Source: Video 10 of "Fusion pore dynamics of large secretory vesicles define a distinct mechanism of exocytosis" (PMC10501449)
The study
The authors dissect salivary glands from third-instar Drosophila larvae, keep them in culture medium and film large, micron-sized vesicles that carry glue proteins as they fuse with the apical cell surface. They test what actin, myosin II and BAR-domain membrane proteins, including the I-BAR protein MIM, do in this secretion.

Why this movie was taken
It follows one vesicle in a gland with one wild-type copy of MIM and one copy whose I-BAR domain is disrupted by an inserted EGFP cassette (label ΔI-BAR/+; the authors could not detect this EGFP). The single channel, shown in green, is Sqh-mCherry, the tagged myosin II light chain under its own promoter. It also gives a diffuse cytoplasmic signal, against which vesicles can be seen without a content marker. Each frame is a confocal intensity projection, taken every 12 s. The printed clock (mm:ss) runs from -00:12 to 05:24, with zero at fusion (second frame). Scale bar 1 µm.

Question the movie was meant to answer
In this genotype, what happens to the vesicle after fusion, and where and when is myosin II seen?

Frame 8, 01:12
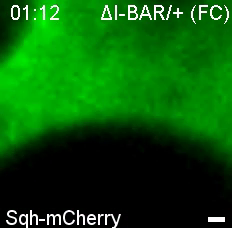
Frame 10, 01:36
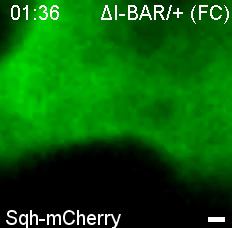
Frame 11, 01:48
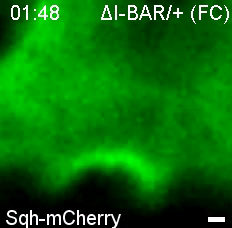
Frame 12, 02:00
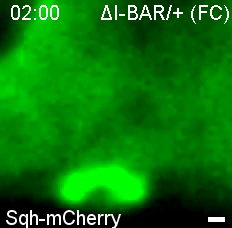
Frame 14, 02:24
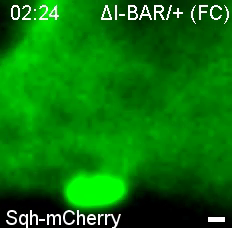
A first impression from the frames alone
A bounded myosin patch forms after the vesicle has lost its neck and flattened. Seen: the vesicle opens and flattens by 01:12 with no Sqh rim. At 01:48 Sqh lines only one arc of the surface, about 6 µm long, while neighbouring apical surface stays at background. The patch stays bounded as it contracts. Established: in wild-type squeezing vesicles myosin arrives while a restrained pore and round sac persist, and the authors' wild-type full-collapse movie also shows late Sqh. Inference: the contractile programme does not need an intact sac or a narrow pore, and something keeps part of the vesicle-derived membrane distinct for over a minute in a continuous surface. A lipid or Rho-regulator domain, surviving actin, or a local response to the perturbation are all possible. Genotype cannot be credited, because wild-type collapse looks similar.

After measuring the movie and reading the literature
Myosin arrives after the vesicle has collapsed
In the two filmed collapses that show myosin, the vesicle opens wide into the gland lumen first and only then does a patch of the contractile motor myosin II appear at that spot; the authors report this themselves, and why the patch has an edge is untested.

What cannot be tested comes first: no movie here labels vesicle membrane, PI(4,5)P2 or Rho during collapse, so the cause of the patch edge is unknown. And the test that the patch narrows in other collapses came out against it, 0 of 3.

What is seen: a glue vesicle about 8.5 µm wide fuses, its pore opens without stopping, and by 00:48 no neck is left. At 01:00, 01:12 and 01:24 the cytoplasm just under the surface is no brighter than deeper cytoplasm (0.93, 0.86, 0.82). A weak rise appears at 01:36. At 01:48 an arc 5-6 µm wide reaches 1.5 while both flanks stay near 0.8. It narrows from 5.1 to 1.5 µm by 04:00 and fades. Stage drift does not explain it; clipping from 02:00 prevents reading amounts.

The reader's wording needs correcting. At 01:12 the surface is a bay about 2 µm deep across the field, not flat, and it retracts about 1.7 µm as myosin appears. True flanks may be out of view until 01:36.

Late myosin at the collapse site holds in 2 of 2 Sqh events, this one and the wild-type one in Video 6. Local actin holds in 2 of 2 LifeAct collapses. But the wild-type patch stands only about 1.2-1.3 times above its flanks and its width fluctuates; the Video 3 actin patch widens and the Video 2 patch narrows only modestly. In Fig. S3 B the SNX1KD actin is spread along the surface and the MIMKD panel has no compact patch, though both end by 01:36. Sharp and steadily narrowing is therefore 1 of 4 events.

The best explanation is that the ordinary actin-then-myosin programme runs at the fused site although the vesicle has already opened. Whether vesicle membrane, Rho state or the actin network itself sets the limit is inference; I put membrane identity at about even odds. The first arc matches only about a tenth of the vesicle's original area. A second vesicle is unlikely, since no round dark body precedes the patch.

The authors report the result in the text, Video 10 caption, Fig. S5 C and, for wild type, Fig. 3 D. The nearest outside paper opened, Tran 2015 (PMC4686765), gives the PIP2, actin, myosin order before integration, not after collapse. Only the untested edge question is left, so the score is low.

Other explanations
1. A self-limited actin network begun during collapse holds the myosin while lipids have mixed. For: LifeAct is on the collapsing profile before the surface levels. Against: something local must start it. Edge set this way: about 35%; not separable here.
2. General response of stretched or curved cortex. For: the bay is deep and retracts as myosin arrives. Against: visible flanks do not respond. About 10%.
3. A second small vesicle fuses at the same place. For: horseshoe shape at 02:00. Against: no dark round body at the site at 01:00-01:36, and the hollow under the arc is continuous with the lumen. About 5%; an out-of-plane one is not excluded.
4. Projection or display clipping makes a broad signal look bounded. At 01:48 the patch is unclipped and already bounded. About 2% in the main movie; in Video 6 clipping is real and the edge there is weak evidence.

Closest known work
PMC10501449 (source, opened): same event, same timing, same main conclusion. Left over: what bounds the patch.
PMC4686765 (Tran 2015, opened by passages), nearest outside paper: in this gland PIP2 enters vesicle membrane about 51 s before F-actin, and myosin follows actin by about 25 s. Differs: the coat forms before compression and membrane integration, not after collapse.
PMC10038153 (Swip-1, opened by passages): order of Rho sensor, Dia, Arp3 and Zip on fused vesicles; no full-collapse case in the passages read.
PMC4359923 (lamellar bodies): abstract only.
Kamalesh 2021 and Rousso 2016: seen only as cited by the source.
New after these: nothing established, only an untested question about the edge.

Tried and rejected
Total patch intensity as a myosin curve: clipped from 02:00. Patch row at 01:24: the reference box fell in the lumen, discarded. Contour profile from 02:00: loses columns at the label text, so widths come from a check.
Test that the patch narrows in other collapse events: run, came out against. Caveats: Video 6 is clipped; Video 2's peak drifts to the left edge of the scan window late on, so its late widths are weak.
Video 3 collapse row, frames 16-20: a held frame, not used as persistence.
Searches for a membrane domain after full collapse found nothing closer.

